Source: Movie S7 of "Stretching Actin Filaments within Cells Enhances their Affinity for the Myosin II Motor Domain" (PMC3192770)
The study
The authors express GFP-tagged myosin II, or parts of it, in living Dictyostelium discoideum amoebae and ask where it is found in the cell, and whether its location depends on mechanical stretching or on particular proteins.

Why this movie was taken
Earlier work implicated the protein PTEN in bringing myosin II to stretched cortex. Here a large, multinucleate cell lacking PTEN (pten-) expresses GFP-myosin II heavy chain. Such cells are grown for 3 days in suspension, then settled on a glass-bottomed dish, where they undergo cytokinesis C: division not coupled to the cell cycle, driven by parts of the cell moving apart on the surface. The parts are joined by a cytoplasmic strand. Live confocal fluorescence, one channel shown in grey; brighter means more GFP-myosin II. The image fills only the upper left; the grey border and black area below are not data. Field width 55 µm, presumably of the image area. Playback 35× real speed; frame interval not stated, no printed clock.

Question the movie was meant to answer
Where is GFP-myosin II in a cell without PTEN during cytokinesis C, and does its distribution change over time?

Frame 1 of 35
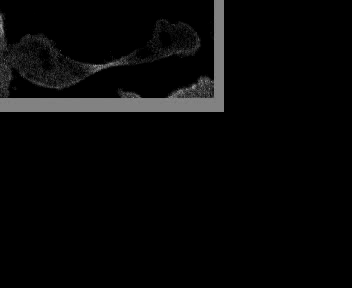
A large *Dictyostelium* cell lacking PTEN is pulling itself apart, and GFP-myosin II is already concentrated in the strand between its two lobes. Myosin II molecules assemble into bipolar filaments that slide actin filaments and tension the cortex; heavy-chain phosphorylation favours their disassembly, so cortical myosin exchanges with a cytoplasmic pool. PTEN, a phosphatase that removes the 3-phosphate from PIP3, has been proposed to help bring myosin II to stretched cortex. In cytokinesis C, crawling lobes stretch the bridge between them without a mitotic cue, so this cell tests whether stretched cortex can collect myosin without PTEN.

Here the lobes span nearly 50 µm, and the bridge has narrowed to roughly 1–2 µm. Myosin signal is strongest along this neck and fades where it widens into each lobe. Both lobes hold a dim, diffuse pool with weak, patchy cortical enrichment, clearest along one flank of the larger lobe; the dark areas inside are probably nuclei or vacuoles that exclude the protein. Myosin can therefore occupy the strand without PTEN, although in so thin a strand the opposing cortices lie too close to resolve, which may add to its brightness. One frame cannot show whether myosin is still accumulating or whether the strand is contracting.

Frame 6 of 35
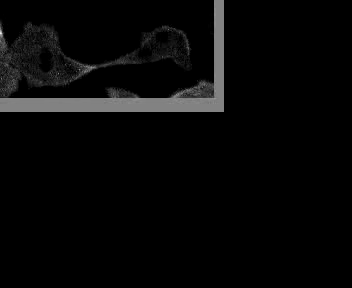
The bridge is thinning even though the lobes are not moving further apart. Its narrowest part falls from about 1.1 to 0.85 µm, while the smaller lobe's outer edge draws back by 2–3 µm. Outward crawling alone therefore does not explain the narrowing. Myosin-driven contraction, or tension squeezing cytoplasm into the lobes, probably contributes.

GFP-myosin II remains enriched without PTEN. Its peak is no brighter than before, but it now sits where the neck widens into the larger lobe and continues along both converging edges. The thinnest stretch falls to about half its earlier brightness, perhaps only because so fine a strand fills less of the optical section.

The smaller lobe extends a dim, myosin-poor protrusion sideways, while the thin myosin-rich cortex along its receding outer edge sharpens. This suggests that the lobe is turning, with myosin helping to retract that side. The larger lobe also spreads sideways. A myosin-free body inside it, present from the start, sharpens into a bilobed shape without clearly growing, which fits a pair of nuclei coming into focus better than a filling vacuole.

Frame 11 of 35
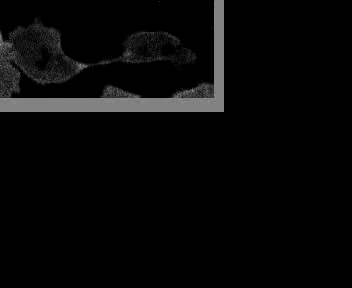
The bridge's broad ends are draining, leaving a longer thread between two myosin-rich anchor points, although the lobes as a whole are still not crawling apart. The uniformly thin stretch roughly doubles, to about 9 µm, as the larger lobe's cone draws back by 2–3 µm and the smaller lobe's long taper gathers into its body. Cortical tension, probably myosin-driven, would squeeze cytoplasm out of these tapers.

GFP-myosin II stays concentrated at the tip of the larger lobe's cone, and a second focus now builds where the thread meets the smaller lobe. The thread itself is dim. Without PTEN, myosin thus collects at both lobe–thread junctions, perhaps as the contractile rear of each lobe.

The smaller lobe first shifts back toward the larger one: a myosin-poor protrusion reaches about 5 µm along the bridge, and the lobe body then fills out behind it, so part of the taper's shortening is simply this lobe spreading over it. Only in the last steps does the lobe lose the myosin-rich cortex along its outermost edge and push a myosin-poor protrusion outward there, by 1–2 µm. Its direction is therefore only beginning to turn outward. The larger lobe's myosin-free body becomes irregular but persists with little loss of area, unlike an emptying vacuole.

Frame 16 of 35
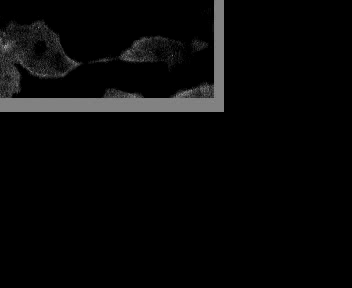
The bridge is close to severing at the larger lobe's end, while the smaller lobe becomes a polarized crawling cell. The thread was continuous until the last step, when a dim gap of 1–2 µm appears beside the larger cone. Because neither side recoils and the remaining thread stays straight, a strand too fine or out of focus to detect is as likely as a break.

Without PTEN, GFP-myosin II persists in the thread's middle, which keeps its brightness while both ends fade. The smaller lobe's compact focus is quickly lost, so it was transient; a broader myosin-rich cap then forms as that end tapers into a cone. Its opposite end stays myosin-poor and advances about 3 µm, its tip seemingly detached, probably because the link is thin or out of focus. This is the rear-myosin pattern of migrating *Dictyostelium*, so rear contraction could explain the cap as well as stretch.

The larger cone's tip focus weakens while myosin lines both flanks. Its myosin-free body persists and rounds up, as a nucleus would.

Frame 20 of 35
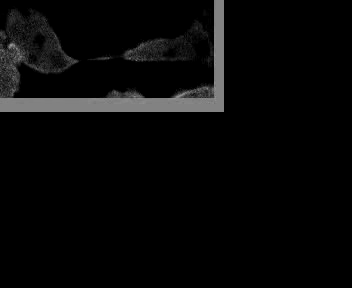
The two lobes are still tethered and still pulling on the bridge. The thread lengthens from roughly 10 to 11.5 µm yet stays thin and straight, and it swings as both ends move. A severed thread should recoil or slacken, so the dim gap beside the larger cone is more likely very thin or out-of-focus strand than a break; faint signal partly spans it at one intermediate step before it is blank again.

Without PTEN, GFP-myosin II persists in the thread's middle, along the larger cone's flanks and at the smaller lobe's tapered rear, while both ends of the thread stay dim. Myosin is probably held on remaining cortical actin, with the finest stretches too thin to register.

The smaller lobe absorbs a side protrusion and widens its front into a ragged, myosin-poor fan that takes in the seemingly detached tip, which was therefore part of the lobe. The larger lobe extends two dim protrusions about 3 µm sideways, so its traction is partly across the bridge. The bright focus beside it probably belongs to a touching neighbour.

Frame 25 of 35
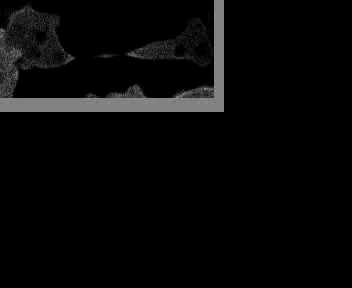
The two lobes keep draining the bridge, which is probably close to breaking beside the larger lobe. The tips move apart from about 11.5 to 13 µm, and the undetectable stretch next to the larger cone roughly doubles to about 4 µm. The remaining thread shortens into a spindle with a myosin-rich middle. That middle barely shifts toward the smaller lobe, so recoil after a break is not evident; thinning from both ends, with residual cytoplasm or cortex gathering between, fits better, though a slack-free break cannot be excluded.

Without PTEN, GFP-myosin II still marks the thread's middle and both facing tips. It sharpens at the smaller lobe's rear as that end narrows, while a broad, myosin-poor lamella consolidates in front: stable front–rear polarity. The larger lobe is less committed, pushing out a blunt, myosin-poor protrusion from its bridge-facing flank, so its cone retracts only about 1 µm. A second small protrusion appears where it touches its neighbour, and could belong to either cell.

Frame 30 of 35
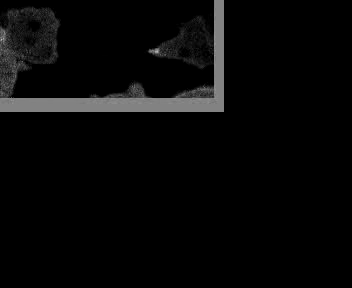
The bridge has broken at the larger lobe's end, completing cytokinesis C without PTEN. Within one frame interval the larger lobe's cone collapses by about 3.5 µm into a flat flank, the smaller lobe's rear springs back about 4.5–5 µm and rounds up, and the thread remnant follows the smaller lobe by the same distance. Such abrupt recoil on both sides argues strongly that the undetectable stretch had been an intact, load-bearing strand rather than an earlier break.

GFP-myosin II roughly doubles in peak brightness at the smaller lobe's blunted rear just as tension is lost. On the larger lobe, the cone-tip myosin becomes a thin line along the collapsed edge, no brighter than the tip had been. Continued stretch cannot explain the brightening. The total signal of the smaller lobe plus remnant does not rise across the break, while the rear occupies less area, so collapsing cortex probably compacts myosin already there; rapid recruitment from that lobe's own cytoplasm would leave the total equally unchanged and remains possible.

The larger lobe's enrichment then fades, whereas the smaller lobe keeps its rear focus as it reels in the remnant, now a bright 2–3 µm tail. Rear contraction or elastic recoil could pull it in.

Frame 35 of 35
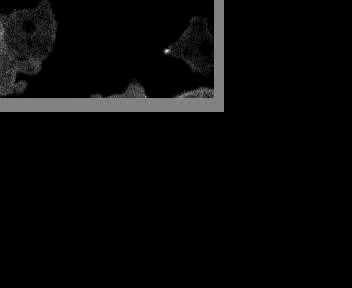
The daughters are now separate cells, and the smaller one is absorbing the last of the bridge. Its tail tip draws in about 4 µm, at a steady 0.8 µm or so per frame rather than in a rapidly decaying snap, so active rear contraction probably now outweighs elastic recoil. GFP-myosin II shrinks from a 2–3 µm tail into a knob of about 1–1.5 µm, while the body and spreading flanks stay myosin-poor. The knob's peak brightness holds steady, but its total signal falls by about a quarter while the cell bodies stay constant. Myosin is thus being lost from the rear as well as packed together, probably by filament disassembly into the cytoplasm, though part of the tail could be leaving focus. The knob outlasts the break, so continued pull from the other lobe is not needed to keep it.

The larger daughter regains no comparable rear. It extends a narrow, myosin-poor protrusion sideways and rounds off its bridge-facing corner as the touching neighbour pushes a lobe beneath it.

Across the movie, then, GFP-myosin II occupies bridge, junctions and finally the rear without PTEN. PTEN is therefore not essential for this localization, though it could still affect its speed or amount.

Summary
A large, multinucleate Dictyostelium cell lacking PTEN divides by cytokinesis C: cortical tension, probably generated by myosin II pulling on actin, drains the bridge between two lobes, and the lobes then pull apart. Actual times are unavailable because the frame interval is not stated.

At frame 1, GFP-myosin II already fills the narrow bridge. Up to about frame 10 the lobes do not separate, and the smaller one even shifts back toward the larger, yet the bridge thins; by frame 11 a thread of about 9 µm has formed, with myosin concentrated at both junctions with the lobes. The smaller lobe then crawls outward, and between frames 16 and 25 the lobe tips move apart to about 13 µm. Myosin remains in the thread's middle and at both facing tips, and the smaller lobe polarizes, with a myosin-rich rear and a myosin-poor front.

Between frames 26 and 27 the bridge breaks beside the larger lobe, and both sides recoil abruptly. The smaller daughter takes the remnant and by frame 35 has reduced it to a bright rear knob, losing some of its myosin on the way. The larger daughter loses its cone and forms no comparable rear.

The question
Without PTEN, GFP-myosin II still concentrates in the bridge, and its distribution changes over time: along the whole neck (frame 1), at the lobe–thread junctions (frame 11), in the thread's middle and facing tips (frames 20 and 25), then in the smaller daughter's rear (frames 30 and 35).

The movie answers location and change clearly, for this one cell. It answers PTEN's role only partly: PTEN is not essential for this localization, but with no PTEN-containing cell for comparison, effects on amount or speed remain open. Nor does it show initial recruitment, since enrichment precedes frame 1, or separate stretch from rear contraction as the cause.

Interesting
1. Myosin's peak brightness roughly doubles at the smaller lobe's rear just as the bridge breaks and tension falls, with no rise in that lobe's total signal. Bound myosin is probably compacted by collapsing cortex, though rapid recruitment from the lobe's own cytoplasm is possible (moderate confidence). The companion Movie S4 reports that a myosin motor fragment also gathers on strands and retracting cortices in myosin-null cells. Laser-cutting bridges while imaging GFP-myosin, an actin marker and a membrane marker, with photobleaching, would separate these.

2. The thread's middle keeps its myosin signal from frame 11 to the break while both ends fade, and the thread breaks at one end. Residual cortex may stabilize the middle, leaving the thinner end to fail; alternatively, the middle simply holds more material in focus (low to moderate confidence). Three-dimensional imaging with a volume marker, across many bridges, would test this.

3. The daughter inheriting the remnant keeps a persistent myosin-rich rear; the other does not. Inherited bridge cortex might reinforce polarity, but this lobe was polarized before the break, the knob is already losing myosin by the end, and the larger lobe touches a neighbour (low confidence). Cutting bridges near either lobe in isolated pairs, then tracking myosin and migration, would test whether inheritance matters.

